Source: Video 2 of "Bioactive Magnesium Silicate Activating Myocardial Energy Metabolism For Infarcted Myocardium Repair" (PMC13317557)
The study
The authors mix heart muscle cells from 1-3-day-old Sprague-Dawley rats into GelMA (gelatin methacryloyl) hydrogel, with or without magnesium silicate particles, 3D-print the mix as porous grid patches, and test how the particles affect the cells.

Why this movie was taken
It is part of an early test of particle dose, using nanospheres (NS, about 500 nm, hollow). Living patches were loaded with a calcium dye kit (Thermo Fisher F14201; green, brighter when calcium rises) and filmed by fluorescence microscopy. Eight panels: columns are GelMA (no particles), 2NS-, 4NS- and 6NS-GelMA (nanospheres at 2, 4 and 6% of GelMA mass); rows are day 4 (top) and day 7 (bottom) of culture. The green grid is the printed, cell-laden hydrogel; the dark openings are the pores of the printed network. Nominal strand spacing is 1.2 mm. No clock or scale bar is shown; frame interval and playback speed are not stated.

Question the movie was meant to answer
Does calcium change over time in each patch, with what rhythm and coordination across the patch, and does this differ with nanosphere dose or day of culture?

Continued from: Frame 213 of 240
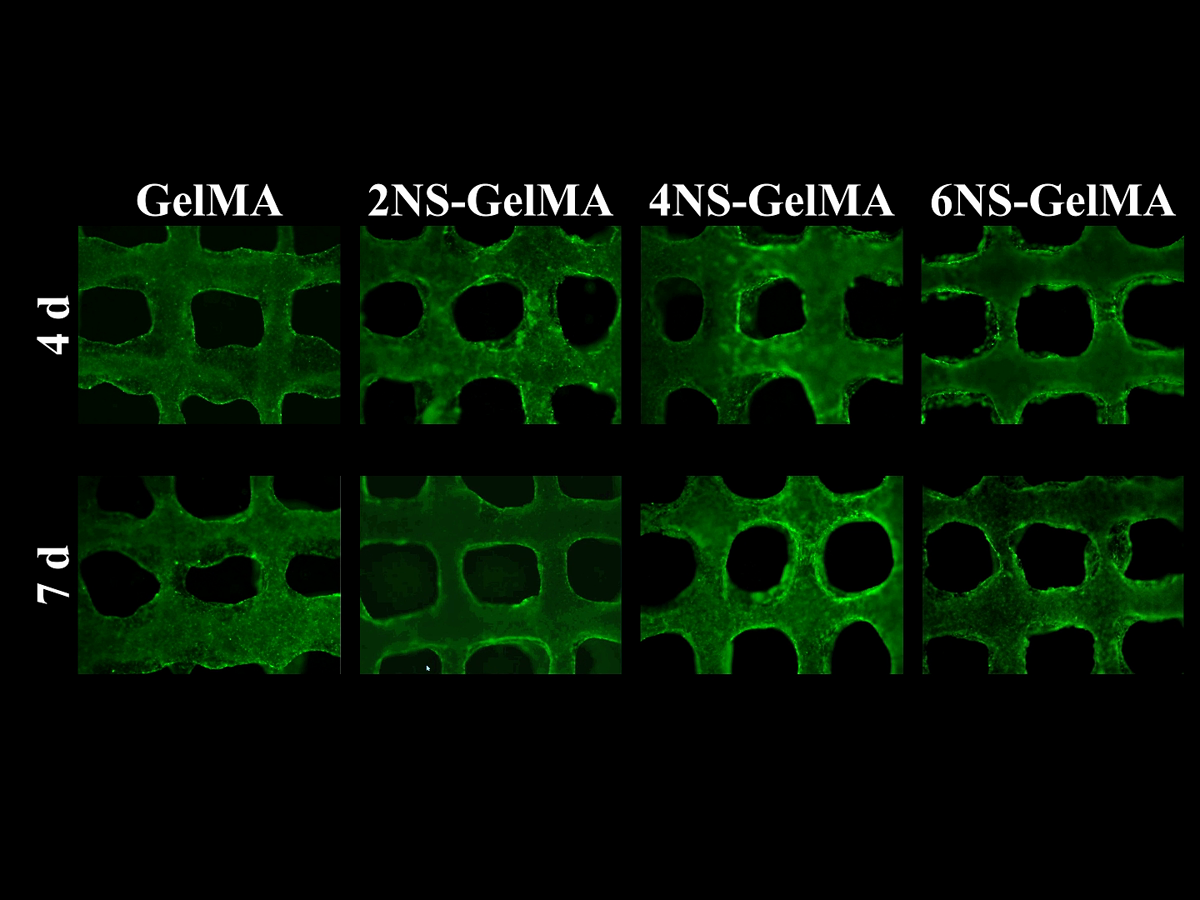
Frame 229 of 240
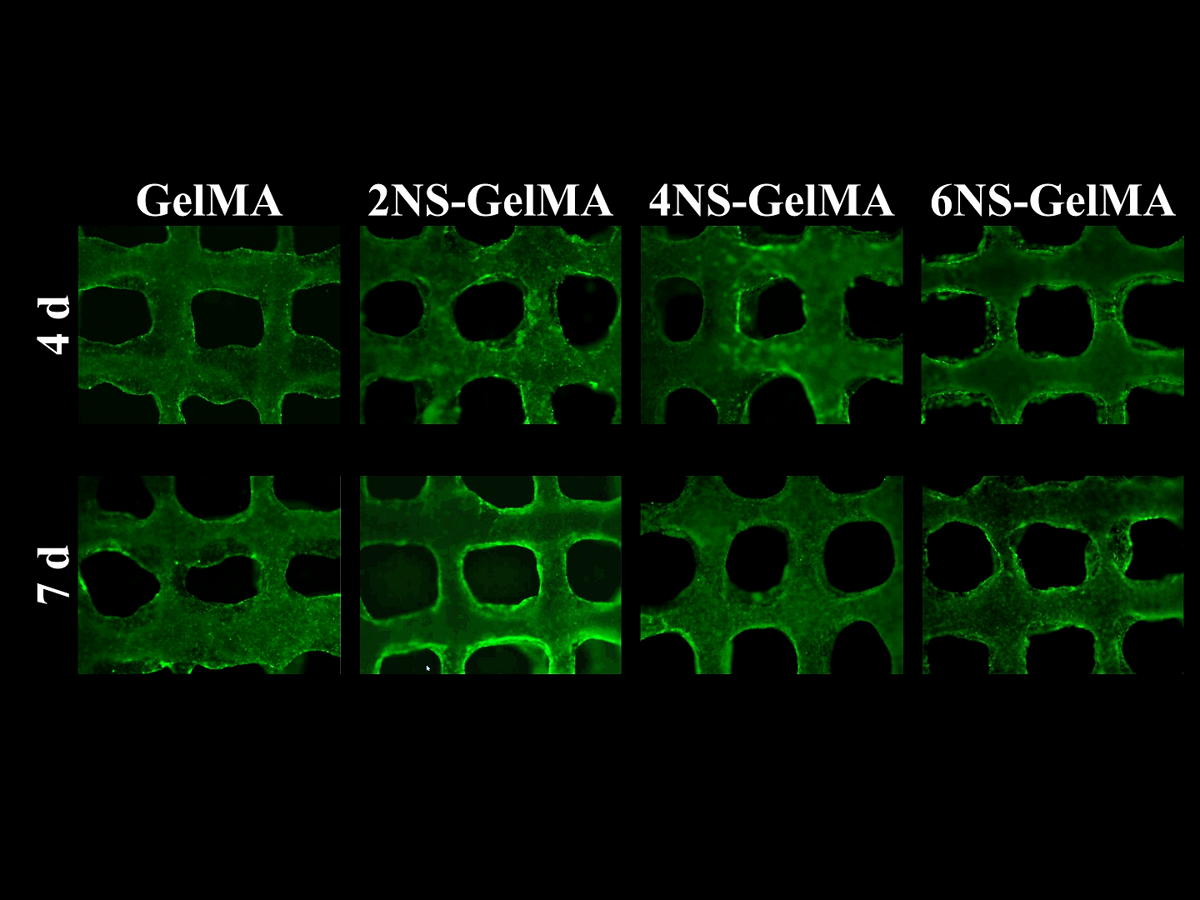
Day-7 2NS cells fire two more broad beats about 13 frames apart, dropping to near rest between them. Both are strongest in the lower strands and the central pore rim, so this patch still looks like coupled tissue following one pacemaker-like group.

Day-7 4NS cells finish their beat at an upper corner, clear within about five frames of the shared-strand flare, rest for some ten frames, and then brighten again at a lower pore margin alone. That restart, about 21 frames after the last one, again supports initiation from below.

Day-7 6NS cells pass their wave along the lower strand to the far connecting strand and, within a few frames of its end, fire again at the side-pore margin that led. That margin now leads wave after wave, like a local pacemaker-like group or a returning wave.

In day-4 GelMA, a lower pore margin fires first and a side-pore margin follows roughly ten frames later without a clear central response, as expected of weakly linked or separate groups. Day-7 GelMA cells brighten along the lower edge and a side-pore margin. Day-4 2NS cells pass a faint rise along the lower strand. Day-4 4NS cells brighten at separate pore margins in turn, local cycling that fails to recruit the patch. Day-4 6NS rests.

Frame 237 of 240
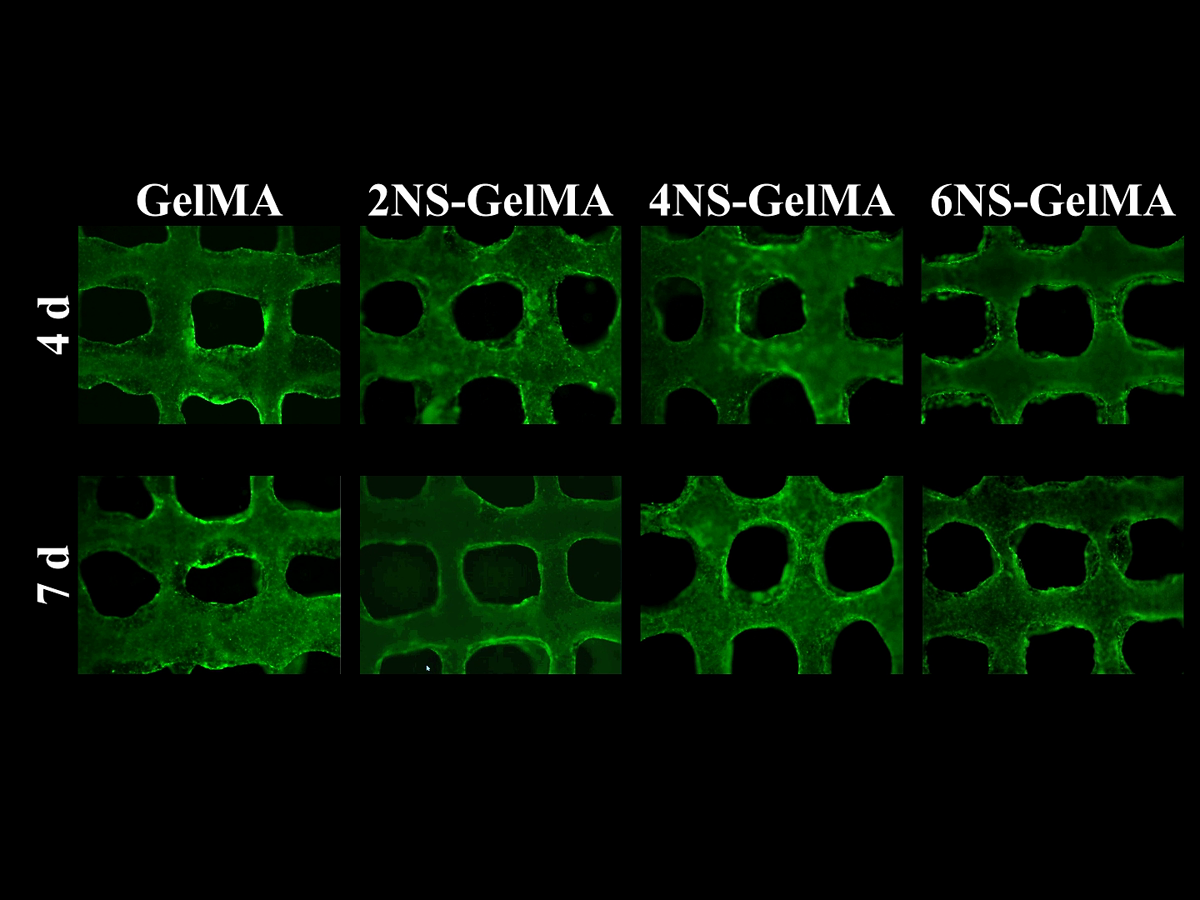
Day-7 4NS cells carry a full beat across the patch. The lower pore margin, already raised, brightens further, and within a frame the shared strand and facing rims flare; about three frames later the upper corner and the far rim of the central pore light as the shared strand dims. This fits slow conduction through gap junctions, entering from below and reaching the far side last.

Day-7 GelMA repeats its upper-margin-then-central-rim order, about three frames apart, while its lower edge fades, further supporting a slow link without particles. In day-4 GelMA, one side of the central pore's rim rises first, and the opposite side and lower pore margin follow within about three frames, so this group can still fire together.

Day-7 2NS cells clear toward rest, lower strands last. Day-7 6NS cells move their wave through the lower strand into the far connecting strand within about four frames. Day-4 2NS cells fire faintly at an upper corner and then along the adjoining upper strand; day-4 4NS flares at one margin and day-4 6NS rests. Tight coordination is clearest in day-7 2NS, with an ordered wave in day-7 4NS, so it does not simply rise with dose, though each condition is one patch.

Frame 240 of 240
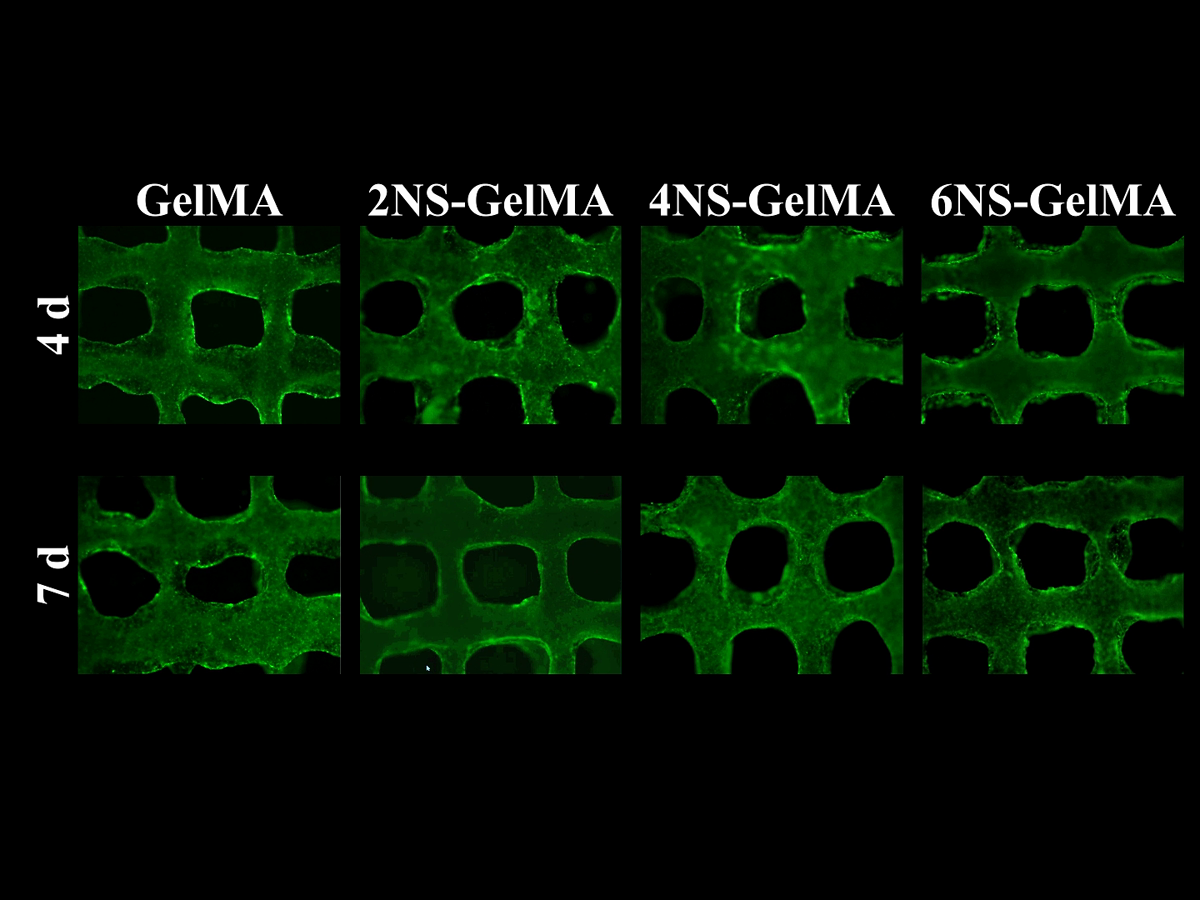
Day-4 GelMA cells again pass their beat around the central pore. As calcium drains from the lower and side rims, where it rose first, cells along the upper rim brighten about three frames later, together with a side-pore margin across the adjoining strand. The same order appeared in the central beat before this one, which supports a wave creeping around the pore and across one strand. The side pore that joins is the one on the opposite side from the independent group that fired earlier, so that group still shows no sign of following the centre.

Day-7 GelMA cells clear the central rim within three frames, while the margin of a neighbouring side pore fires again, about ten frames after its last rise and out of step with the centre.

Day-7 4NS cells drain almost everywhere, completing their beat, and day-7 2NS cells settle toward rest. Day-4 2NS cells hold a faint rise in the upper strand and one lower corner. The remaining patches barely change.

The movie thus ends with spontaneous calcium cycling in particle-free and nanosphere patches alike, most regular and widely shared in day-7 2NS and 4NS. It cannot show whether nanospheres, cell density or patch variation causes that difference.

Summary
Neonatal rat cardiomyocytes in the printed strands cycle calcium spontaneously. In heart cells generally, calcium entry triggers store release, pumps and exchangers clear it, and gap junctions pass excitation onward. Here, fast rises, slower falls and moving fronts fit that scheme. With no clock, times are frame numbers, and each panel's image renews only every two to three frames.

Day-7 2NS cells fired broadly about every 13 frames, an upper strand slightly ahead. Day-7 4NS cells fired about every 22 frames, each time in the same order: lower pore margins, shared strand, upper corner (frames 59-65, 95, 112, 153, 213, 237). Day-7 GelMA cells often fired at an upper margin before the central rim (frames 123, 153, 183-191, 237). Day-7 6NS cells passed slow waves, usually from a side-pore margin through the lower strand to the far connecting strand (frames 36-52, 112, 191-213, 229-237). Day-4 6NS cells fired rarely and strongly, upper and lower strands out of step. Day-4 GelMA cells fired in regional groups, one creeping around the central pore (frames 153, 240). Day-4 2NS cells passed faint rises of some 10-20% along the strands, and day-4 4NS cells flared at separate margins.

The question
The movie answers partly. Calcium changes over time in every patch, including particle-free GelMA. Rhythm and sharing are clearest in day-7 2NS. The mean correlation between small regions of a patch was 0.78 there, 0.54 in day-7 4NS, 0.51 in day-7 GelMA and 0.23 in day-7 6NS. At day 4 it was 0.71 in 6NS, whose rare, long transients raise it, 0.21 in 2NS, 0.14 in GelMA and 0.05 in 4NS. Coordination is thus greater at day 7 for GelMA, 2NS and 4NS but not 6NS, and does not rise simply with dose. In another day-7 movie of the study, 2NS and 4NS fields were again more in step (0.73 and 0.69) than GelMA (0.44). Whether dose or age causes these differences is unanswered: each condition here is one patch, beat rates lack real units, panels may not share one timescale, and cell density and dye loading are uncontrolled.

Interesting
1. All eleven day-7 4NS beats began at a lower margin and reached the upper corner last, some five to ten frames later. This may be a pacemaker-like group at or beyond the field's edge, or a wave circling back. Neonatal rat monolayers show both focal and re-entrant activity, and re-entry is more likely when coupling is partial (PMC4452796). Confidence is high for the order, low for the cause. A wider field, voltage imaging or cutting the linking strand would test it.

2. Transients often ran along pore margins, and at frame 191 opposite sides of one day-4 6NS strand were out of step. Margins may be denser, better-coupled conduction paths. Confidence is moderate, since edge optics could exaggerate this. Confocal calcium maps with connexin-43 staining, plus a gap-junction blocker, would help.

3. Day-4 6NS calcium took some five to nine frames to fall by half, and the faint day-4 2NS rises about as long, whereas day-7 2NS and 4NS took one to four; but day-4 GelMA was also mostly quick. This could reflect immature clearance, a particle effect, or asynchronous cells blurred together. Confidence is low. Single-cell decay times at a known frame rate, with caffeine pulses and SERCA or exchanger inhibitors, across replicate doses and days, would separate these.

